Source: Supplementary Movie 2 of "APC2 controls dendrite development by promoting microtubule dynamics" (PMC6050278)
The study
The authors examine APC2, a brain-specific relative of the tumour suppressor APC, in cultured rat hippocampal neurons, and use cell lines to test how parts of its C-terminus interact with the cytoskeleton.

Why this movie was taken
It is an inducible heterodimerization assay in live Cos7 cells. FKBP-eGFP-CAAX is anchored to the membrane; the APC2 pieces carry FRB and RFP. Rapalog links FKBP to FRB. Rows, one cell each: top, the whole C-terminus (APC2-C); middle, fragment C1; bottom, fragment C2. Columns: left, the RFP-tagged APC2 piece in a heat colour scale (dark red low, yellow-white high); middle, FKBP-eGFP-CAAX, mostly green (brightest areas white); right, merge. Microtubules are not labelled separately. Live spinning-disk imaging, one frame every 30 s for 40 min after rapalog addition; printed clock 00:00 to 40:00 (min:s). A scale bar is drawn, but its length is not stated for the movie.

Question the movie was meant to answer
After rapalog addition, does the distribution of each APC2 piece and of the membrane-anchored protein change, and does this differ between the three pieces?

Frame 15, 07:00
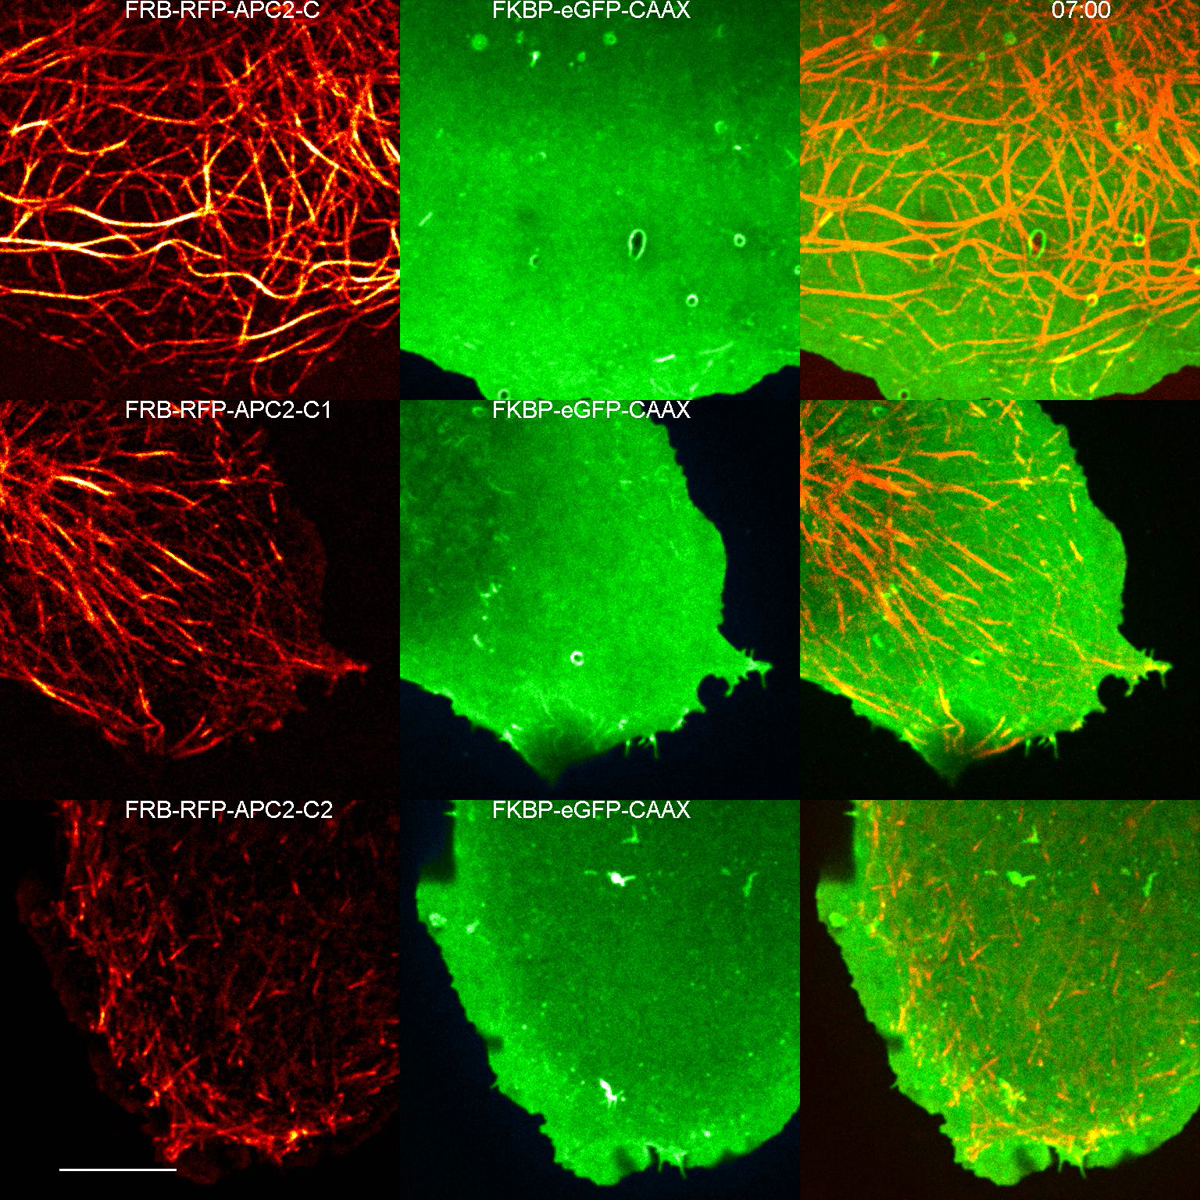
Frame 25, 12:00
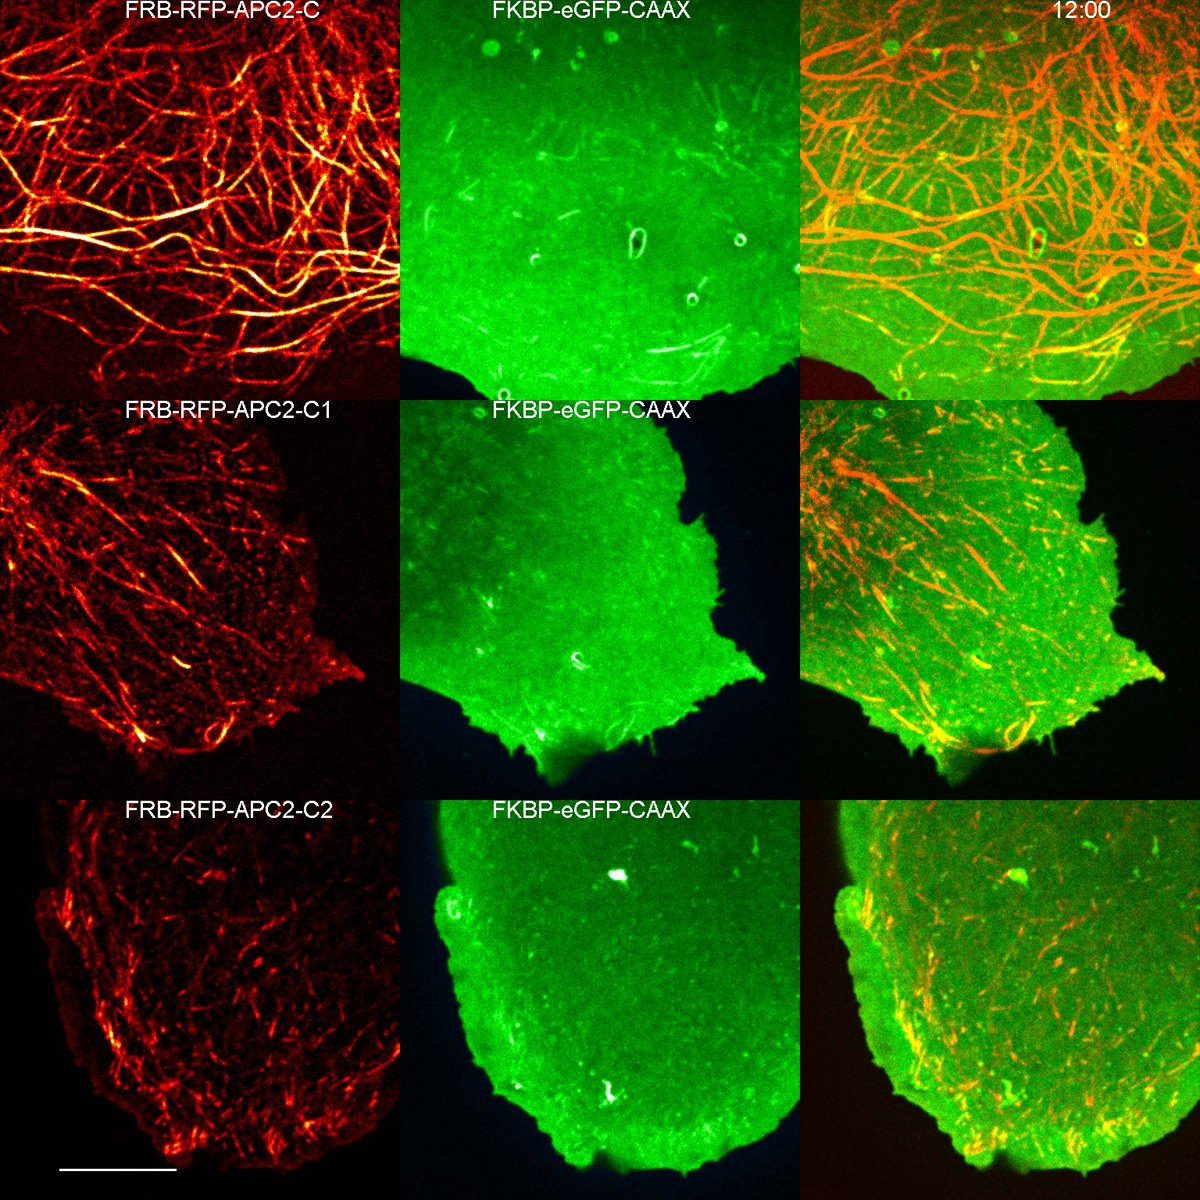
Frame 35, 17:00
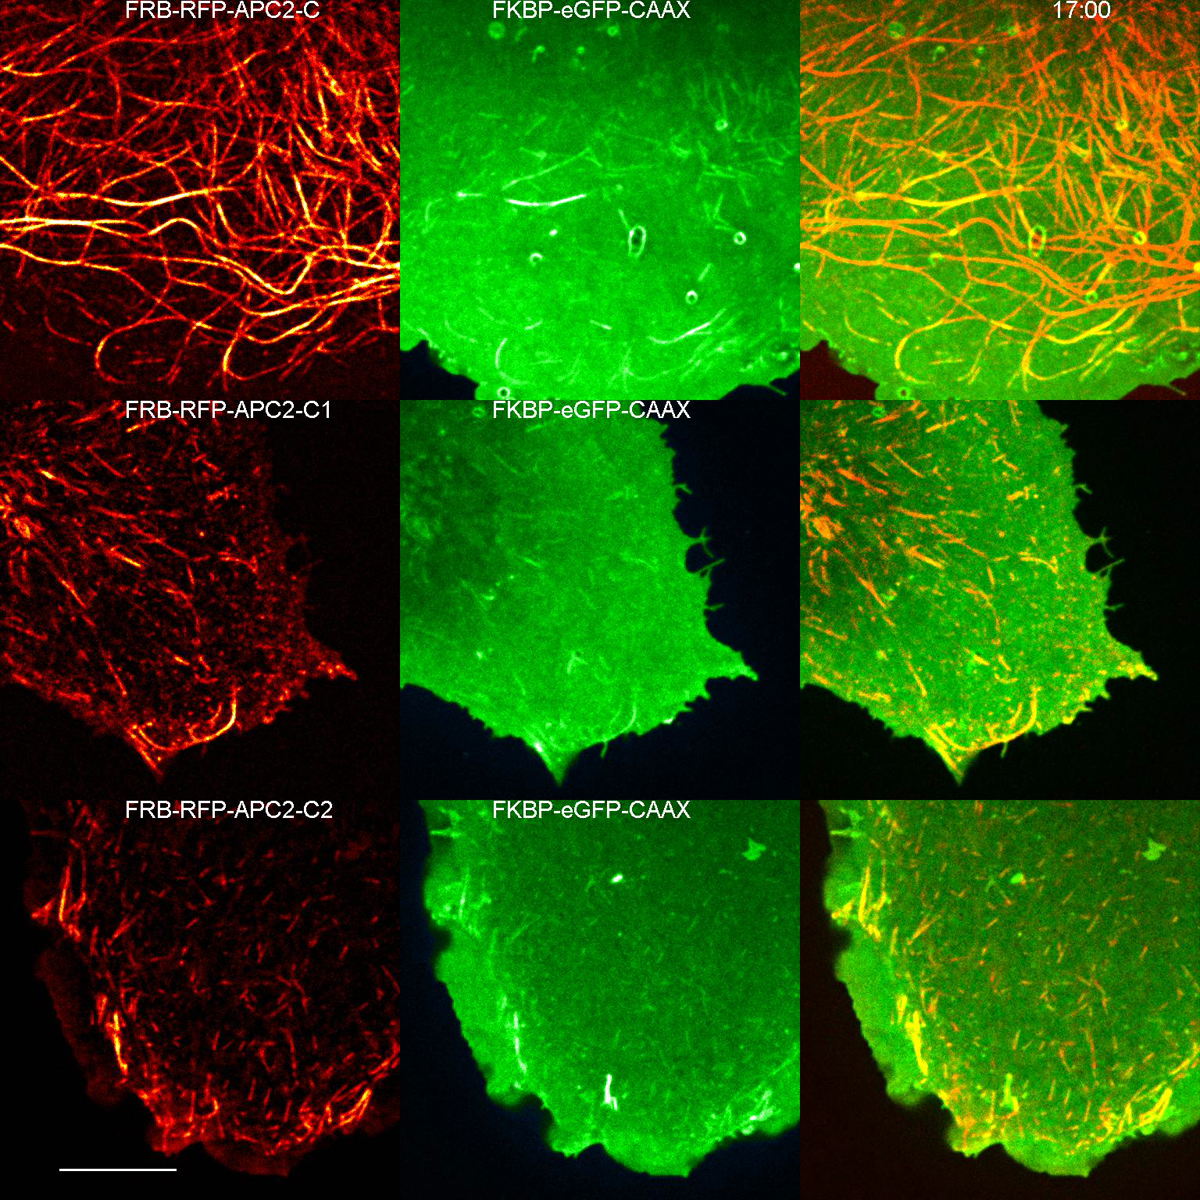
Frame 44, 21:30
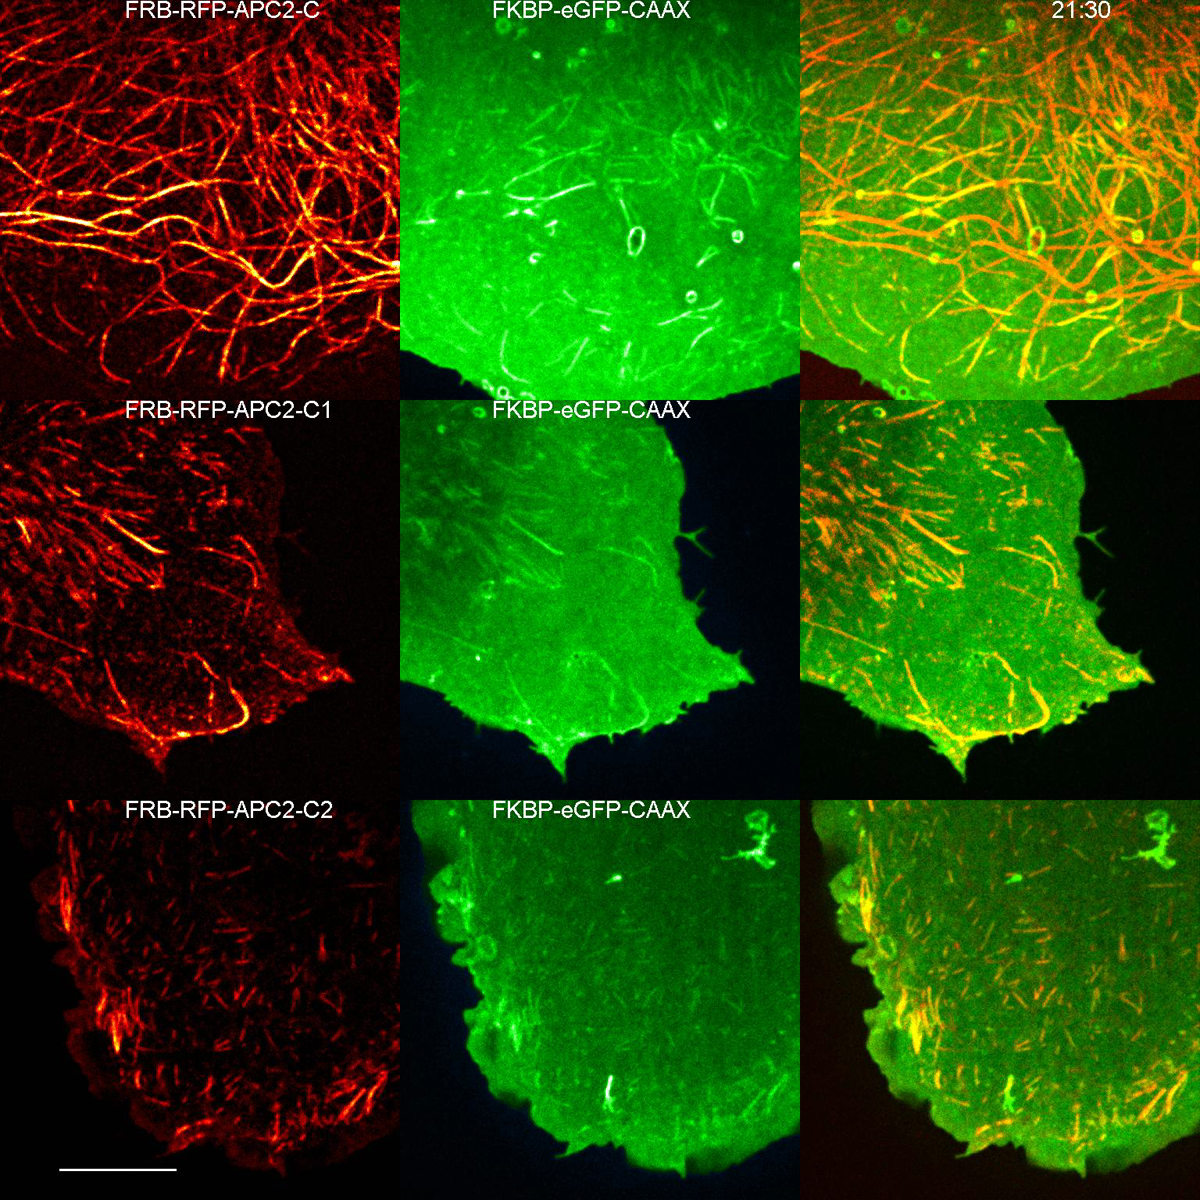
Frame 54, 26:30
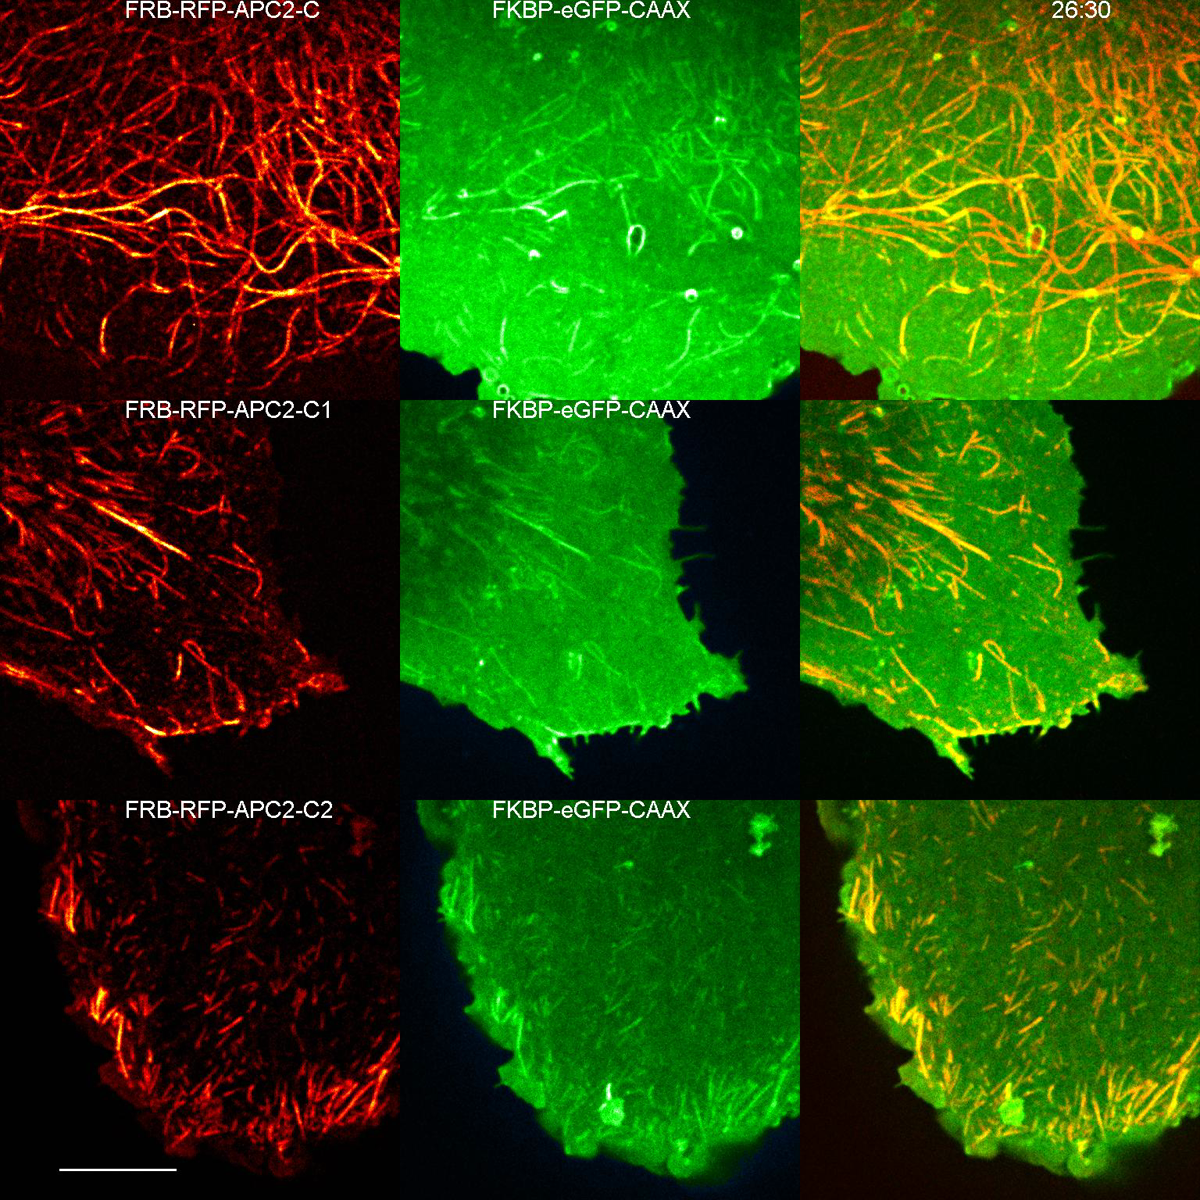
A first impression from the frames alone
CAAX segments on one bundle extend and join like a zip. Frames: two short CAAX segments on an already APC2-C-bright bundle lengthen toward one another and form a continuous line by 17:00, while the APC2-C bundle itself was continuous throughout. Inference: capture spreads from existing contacts, as if each contact brings the next stretch of filament into reach of the membrane, rather than appearing everywhere APC2-C is present. This suggests that geometry, not only APC2-C binding sites, limits coupling.

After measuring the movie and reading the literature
Membrane contact lengthens along one filament bundle
In one cell, after a membrane protein was chemically linked to APC2-coated filaments, the link on one bundle began at four spots and lengthened slowly until neighbouring stretches met; whether each contact causes the next was not tested.

Filament height was not recorded, so the claim that each contact causes the next cannot be tested here. What can be tested is whether membrane capture starts at a few spots and lengthens, and on the bundle the first reader chose it does. A kymograph along the moving bundle shows no anchor line for about eight minutes, then wedges opening from isolated points. There are four seeds, not two; two main segments lengthen towards each other and join by frame 34 (16:30) at three thresholds, although a dim notch later reappears. Contiguous growth supplies 126 of 142 captured columns. Widths relative to each frame's peak also grow, so this is not just brightening. APC2-C was already on the bundle, and its brightness did not predict where capture began.

Four of four further hand-chosen filaments in this cell also show growing stretches, two with merging. An unbiased test in the same cell compares parts of the same filament segment: those near an existing captured stretch were captured within two minutes more often than distant parts (0.21 against 0.11; 99 segment-times; difference 0.03-0.18). The effect is modest. Runs touching a captured stretch number 28 forwards in time but also 19 backwards, so flicker and motion contribute. The preference for connected filament does not weaken with distance, as expected if some whole filaments simply lie nearer the membrane. Most cell-wide captured pixels were not near a connected stretch. The C1 cell shows no bias; the C2 cell does, but microtubule growth can explain that.

The three moving fronts advance about 0.2-0.5 um/min, on a scale inferred from the same cell in Fig 6e. This is too slow for microtubule growth. Two readings remain nearly equal: adhesion that spreads by holding the next stretch close, or a curved bundle drifting passively against the membrane. The bundle was already moving sideways before capture, and capture hardly reduced its jitter. Both readings agree that APC2-C presence alone does not set the timing.

The paper reports that long APC2-C stretches are recruited; its kymographs appear to cut across bundles and its graph is an endpoint. I found no report of seeds, fronts or joining there or in Supplementary Fig 4. The nearest known result is adhesion-driven membrane spreading on microtubule shafts in a purified system (PMC7090928). What is left is a measured example in one living cell. Axial imaging ahead of a front would decide between the readings.

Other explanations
1. Passive geometry (0.42, nearly equal to the best): a smoothly curved bundle comes nearer the membrane as the cell moves or thins, so contact zones widen without one contact pulling the next. For: bundle A drifts about 15-30 px sideways and changes shape over f14-42, starting before capture; CAAX-dark patches near x 120-135 fade by f28-36; the connected-filament excess is flat with distance. Against: onset is unrelated to early local membrane brightness (rho -0.04, p 0.63), a weak test because brightness is not height. Not excluded. It keeps the weaker claim that something beyond APC2-C presence sets timing.
2. Slow local chemistry (0.08): uneven rapalog/FRB-FKBP binding, or diffusion of linked APC2-C along the lattice. For: slow fronts. Against: APC2-C already abundant ahead of fronts; onset not earlier where it is brighter. Not excluded.
3. Microtubule growth or another microtubule joining the bundle (0.03 for bundle A). Against: bundle already present and fronts far too slow. It is the paper's explanation for C2, so the C2 bias (near 0.195, far 0.083) is not counted for zipping.
4. Threshold creep, bleed-through, saturation or tracing error (<0.03 for bundle A). Against: three thresholds agree at joining, peak-normalised width grows, no green line for 8 min on the same bright RFP bundle, raw frames show it. For the cell-wide counts, flicker and motion matter (time-reversed control). Saturated green (about 1-4% of pixels over the sampled frames from f20) limits intensity claims.

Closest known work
PMC7090928 (opened, passages), nearest: giant vesicles with a membrane-bound microtubule-binding protein. Membrane slides along microtubule shafts by 'adhesion-driven biased membrane spreading', linkers concentrate at contacts, speed decays with tension. Same: motor-free spreading of membrane-microtubule adhesion along an existing shaft. Different: purified system, membrane tubes moving on microtubules, not plasma membrane and a movable bundle in a living cell. Left as new: induced seeds, slow bidirectional fronts and joining on a pre-coated bundle in one living cell.
PMC6839619 (opened, passages): membrane-attached 480AnkG forms long linear stretches in COS-7 cells and brings microtubules within 30-60 nm of the membrane. Same: linear plasma membrane-microtubule stretches. Different: EB-dependent, no induced onset, no front in the passages read.
PMC5478281 (not opened; abstract opening): axon-axon zippering under tension, a physical analogy only.
PMC6050278 (source, opened): recruitment of stretches, not their growth.

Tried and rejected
Came out against or null: brighter APC2-C captured earlier (rho 0.08); brighter early membrane captured earlier (rho -0.04); clear loss of lateral motion on capture (small difference); connected-filament excess decaying with distance (it does not); strong forward-over-backward asymmetry of touching runs (28 vs 19 only); C1 bias.
Limits: the four extra kymographs were hand-chosen and traced on both channels. Cell-wide tests tolerate motion by dilation rather than tracking, so they mix growth, flicker and movement. Far-left front fits failed. Not possible: axial position, tubulin label, vehicle movie, replicate cells. Searches found no direct precedent but cover titles and abstracts only.

